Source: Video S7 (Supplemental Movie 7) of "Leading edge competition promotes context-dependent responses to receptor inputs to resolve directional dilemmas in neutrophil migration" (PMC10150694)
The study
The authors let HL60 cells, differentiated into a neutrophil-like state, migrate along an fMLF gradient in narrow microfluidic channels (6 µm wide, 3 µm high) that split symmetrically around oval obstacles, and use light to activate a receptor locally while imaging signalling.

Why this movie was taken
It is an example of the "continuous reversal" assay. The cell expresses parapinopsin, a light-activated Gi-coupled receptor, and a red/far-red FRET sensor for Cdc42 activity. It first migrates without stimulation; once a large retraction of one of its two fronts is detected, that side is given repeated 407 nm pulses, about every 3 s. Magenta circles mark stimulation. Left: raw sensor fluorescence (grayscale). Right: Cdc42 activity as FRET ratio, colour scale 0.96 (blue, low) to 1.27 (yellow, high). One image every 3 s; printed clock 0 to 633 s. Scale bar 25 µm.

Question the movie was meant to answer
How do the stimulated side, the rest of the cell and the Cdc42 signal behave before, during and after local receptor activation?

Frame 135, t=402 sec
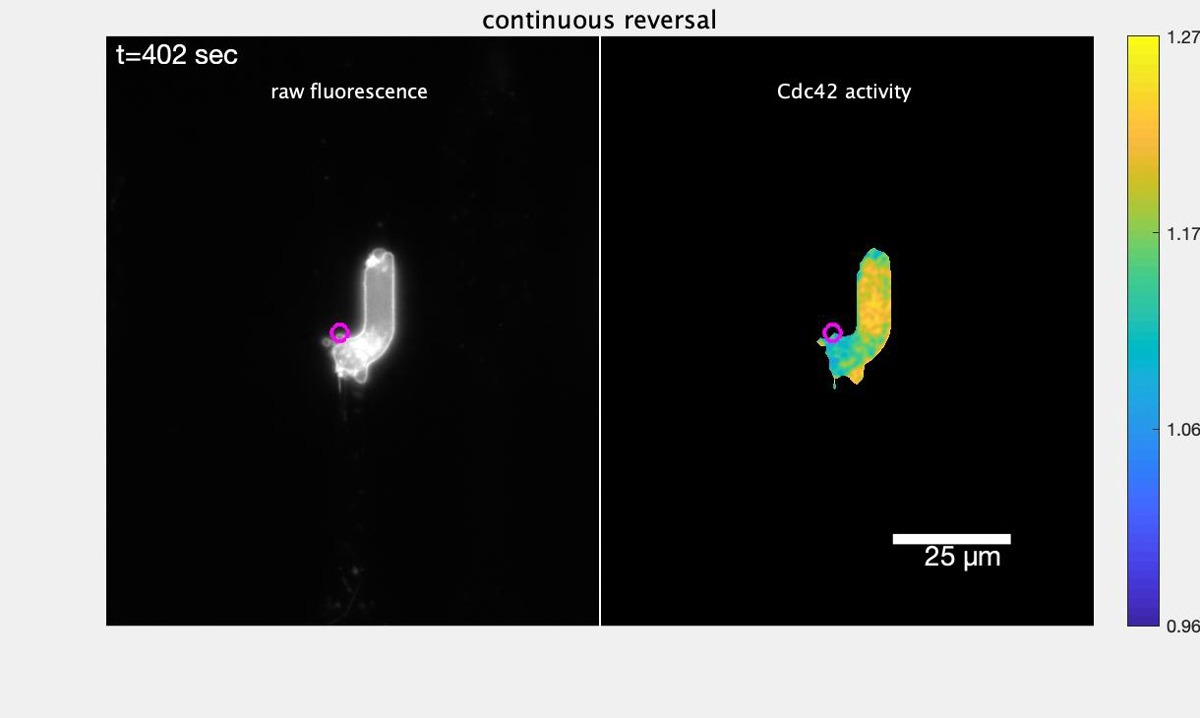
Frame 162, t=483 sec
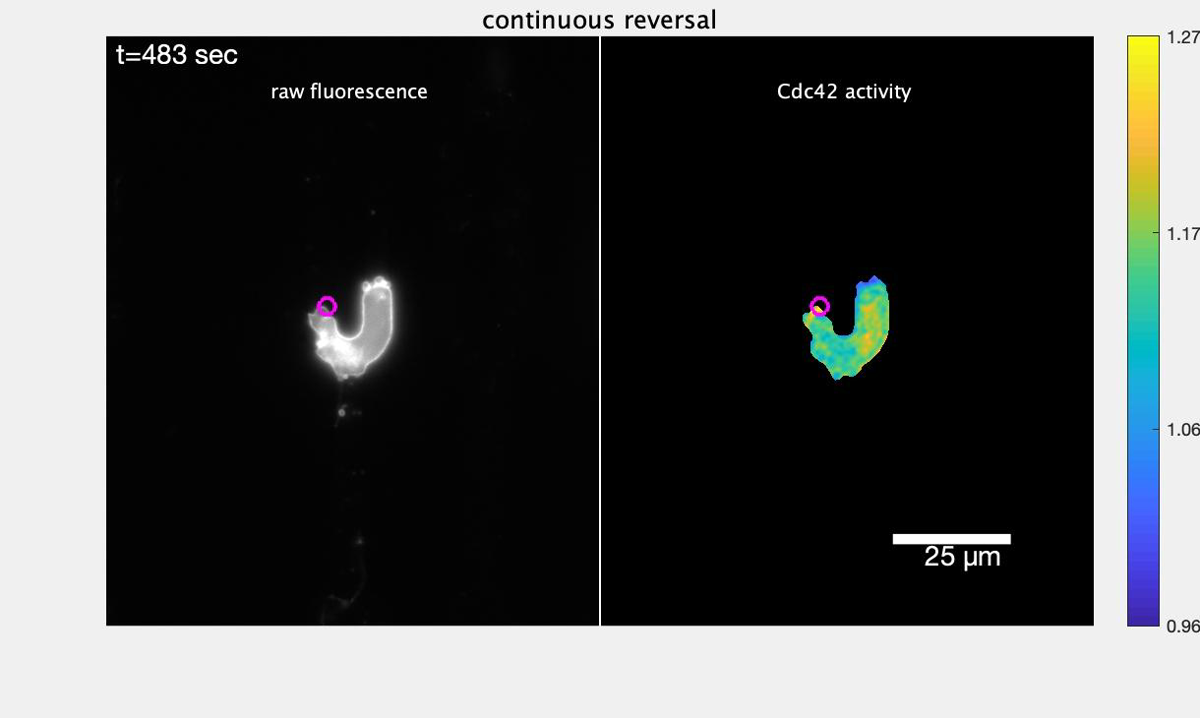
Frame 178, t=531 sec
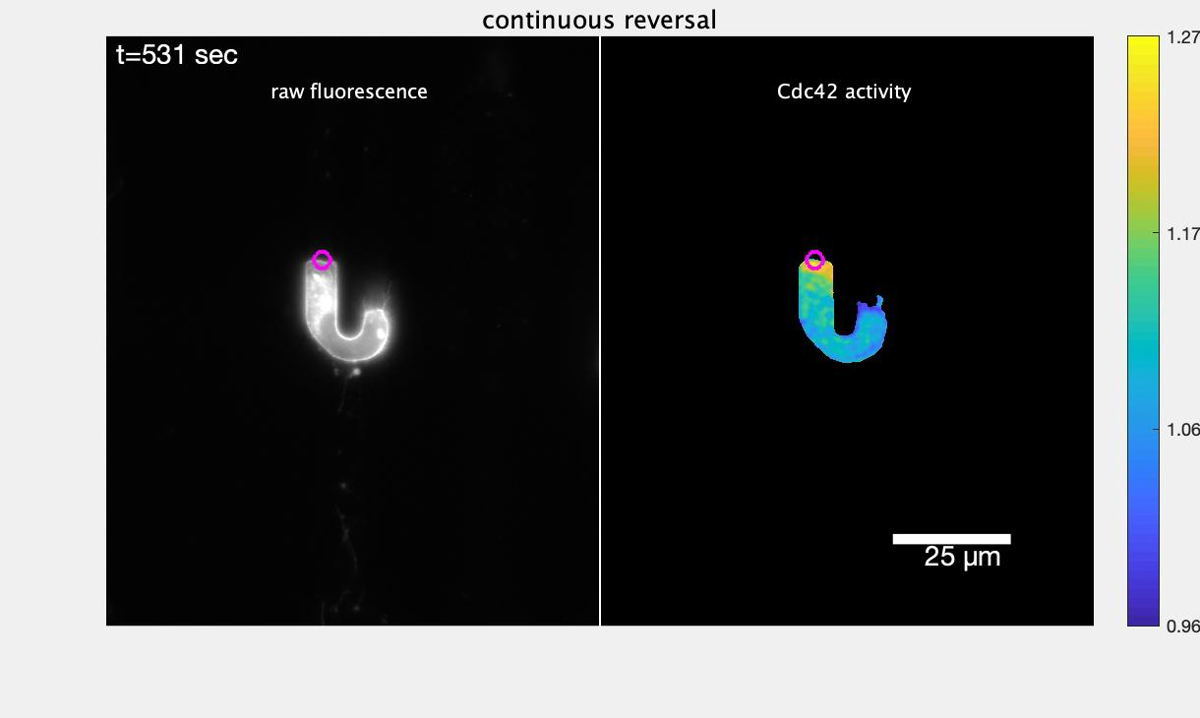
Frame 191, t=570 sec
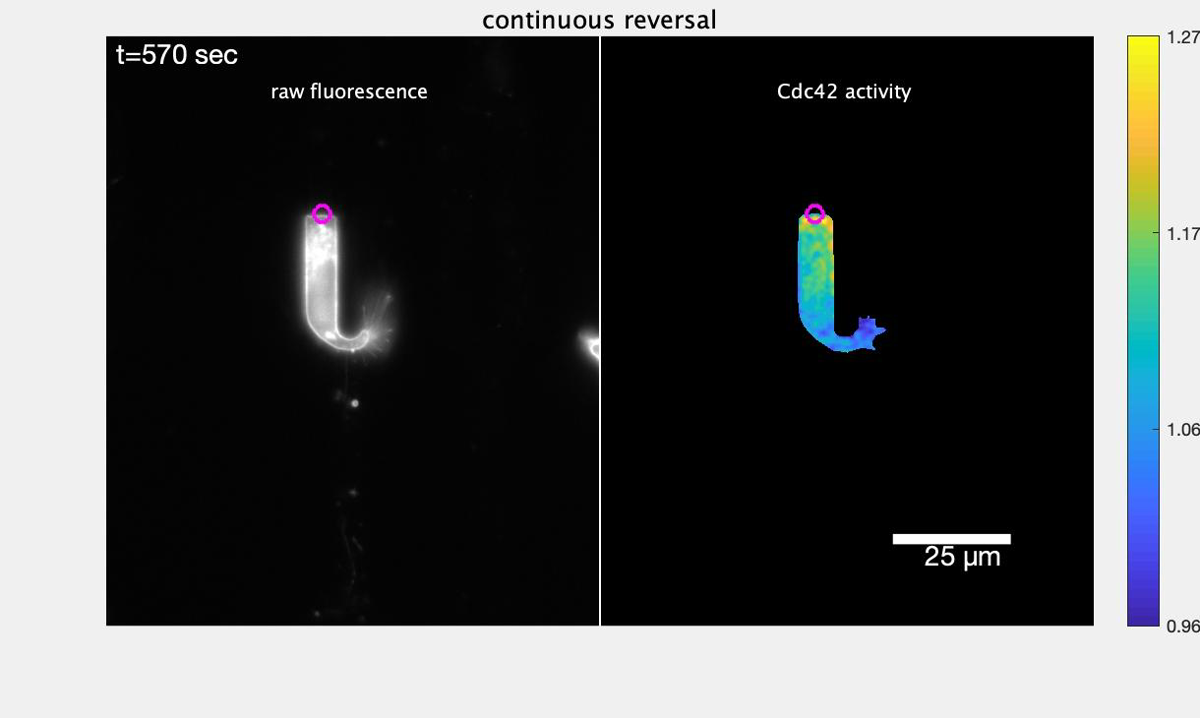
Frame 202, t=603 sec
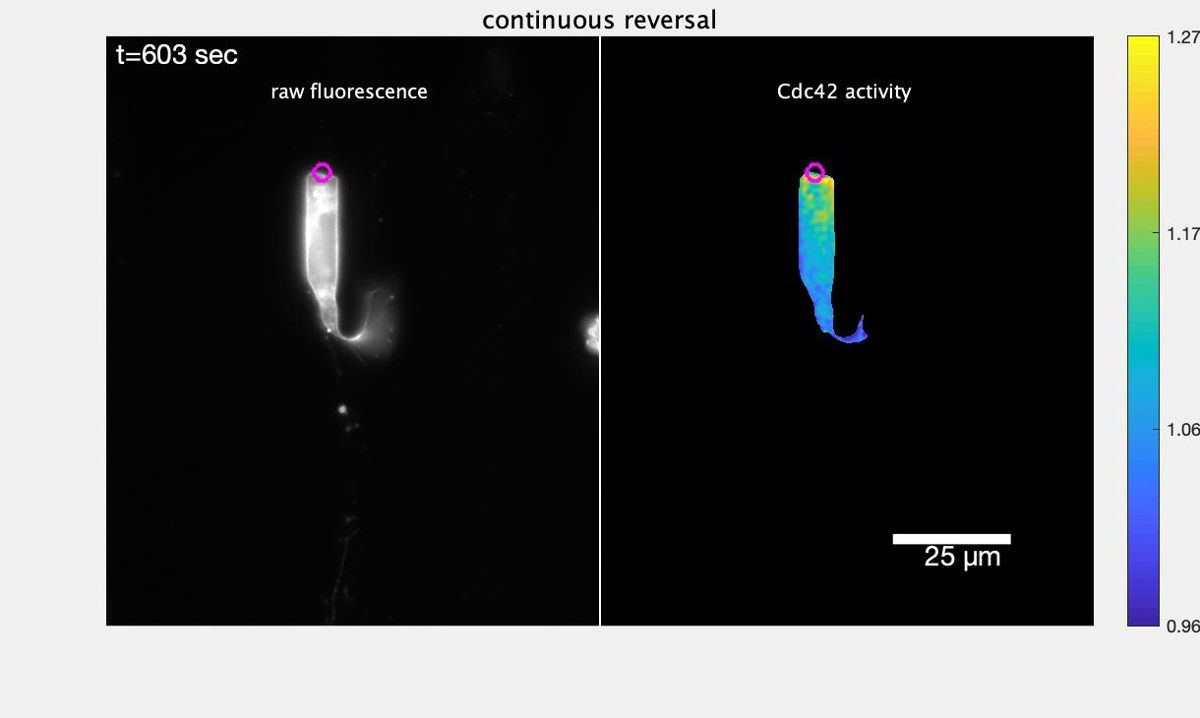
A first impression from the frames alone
Cdc42 collapses across the cell within about 20 s as the new front sets off. Seen: at 504 s the U-shaped cell is high in the stimulated arm and at the bend. By 522 s the bend and old arm are low while the stimulated tip stays near 1.2 and advances; the earlier notes put the mean ratio at 1.17 before and 1.10 after. The high zone fades in place and does not visibly travel to the new tip. Inference: a switch-like global inhibitor, such as membrane tension or restored rear contractility, engages once one edge really moves. Front motion would then end the depolarized state instead of merely following it.

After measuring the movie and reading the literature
Cdc42 drops outside the tip as front accelerates
In one light-steered neutrophil-like cell, a front-promoting signal that had been high over most of the cell for minutes fell within about 20 seconds away from the stimulated tip, just as that tip sped up two- to three-fold and the cell began to stretch, but the movie cannot say which caused which.

What this movie cannot give comes first. It is one cell, imaged every 3 s, without a tension, myosin or actin read-out, so the cause of the event is untested.

The event itself is real. After losing one front and being stimulated there, the cell stalled for about five minutes with Cdc42 activity raised over most of its body. Around 504 s the whole-cell median fell from 1.165 to 1.096 in about 22 s, the largest such fall in the film and nine times the frame jitter. Brightness and background do not explain it: a larger change in both, earlier, left the ratio flat.

Two parts of the description need narrowing. The fall spares the stimulated tip and barely touches the arm behind it; the bend, old arm and old tip lose about 0.09, nearly together. And the tip did not first move then. It had crept forward for over 100 s and now sped up 2.3- to 3.5-fold.

Tip speed-up, start of arm stretching and start of the ratio fall all lie at 502-504 s, and a bootstrap cannot order them. Stretching is therefore a fair candidate, but it is not enough: the ratio is half-way down after only about 2 um of extension, and similar lengths earlier went with a high ratio. The reader's tension switch is one possibility. Another is that the light spot, long parked near the body, leaves with the tip, since responses to this receptor fade quickly without light.

In five other movies no fall is as large in ratio units. Scaled to colour range, S5 and S9 reach 14% against 19% here, so the event is less exceptional than it looks. In S9, the one other reversal, the edge turns at 88 s and a smaller fall begins at 94 s.

The source prints this cell at 501, 516 and 531 s without comment, and its edge averages show direction changing before Cdc42 polarity. It argues for mechanical coupling. The nearest paper opened, PMC8595366, reports the same order in straight channels, with the old front reacting only once the cell is stretched. What remains new is the speed and near-synchrony of the distal fall in one stalled cell. I call it a clear example of known repolarization, of modest interest, with causality open.

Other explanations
1. The reader's: real front motion switches on a global inhibitor such as membrane tension (about 15%). For: common onset, near-synchronous distal fall, published tension work in these cells; in S9 the edge turns before the ratio falls. Against: the tip had advanced slowly for over 100 s without collapse; tip and ratio onsets cannot be ordered in S7; the fall is not global.
2. End of receptor-driven activation of the cell body (about 15%). For: the spot stayed about 6-10 um from the centroid for some 350 s, then left with the tip, 9.7 um at 504 s to 12.2 um at 522 s; responses to this receptor attenuate at once when pulses stop. Against: ratio was as high at 9-10 um at 216-270 s; in S5 the ratio kept rising for over 20 s after its pulses ended. Not excluded.
3. Rear contractility returns first (about 7%). For: one old-arm segment starts early, 494 s [492-498], and the old-arm ramp fit starts at 494 s. Against: old-edge retraction slows at 509 s.
4. Imaging artefact (about 3%). For: whole-cell frame-to-frame jitter exists. Against: regional pattern, size 9 times jitter, and the earlier brightening without a fall.

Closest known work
Nearest: PMC8595366 (opened, keyword passages). 78 optogenetic reversals in straight channels: direction flips at 27 s, Cdc42 cross-point at 51 s, the old front falls only after the stimulated rear is high, and distant effects appear once the cell is stretched. Same order and proposed coupling; it measures edges, from a polarized start. 
PMC10150694 (source, opened): this cell, edge averages only. 
PMC8595684 (opened, keyword passages): Cdc42 undershoots baseline within about 25 s of a global light pulse; negative regulation is partly actin-dependent, largely not. Same time scale, different set-up. 
PMC13279283 (opened, keyword passages): Rac-driven protrusion raises tension and activates Rho at the far side; Cdc42 was not the read-out. 
PMC4900667 (search abstract only): tension as a long-range inhibitor of actin assembly. 
Left as new: the speed and near-synchrony of the distal fall out of a stalled high-Cdc42 state, in one cell.

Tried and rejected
Travelling wave to the new tip: not seen. Brightness or background cause: rejected by the earlier brightening. My first reading that stretching comes too late to matter is withdrawn: it rested on a noisy skeleton length; edge positions show stretching starts at 504 s, with the fall. Stretch as sole cause remains unsupported. Lead or lag of motion: tested by bootstrap, unresolved. Tests that cannot be run here: 1-s imaging, many aligned reversals, tension or myosin probe, actin block. Checks (error) and 19 (no output) were redone as 16 and 24.

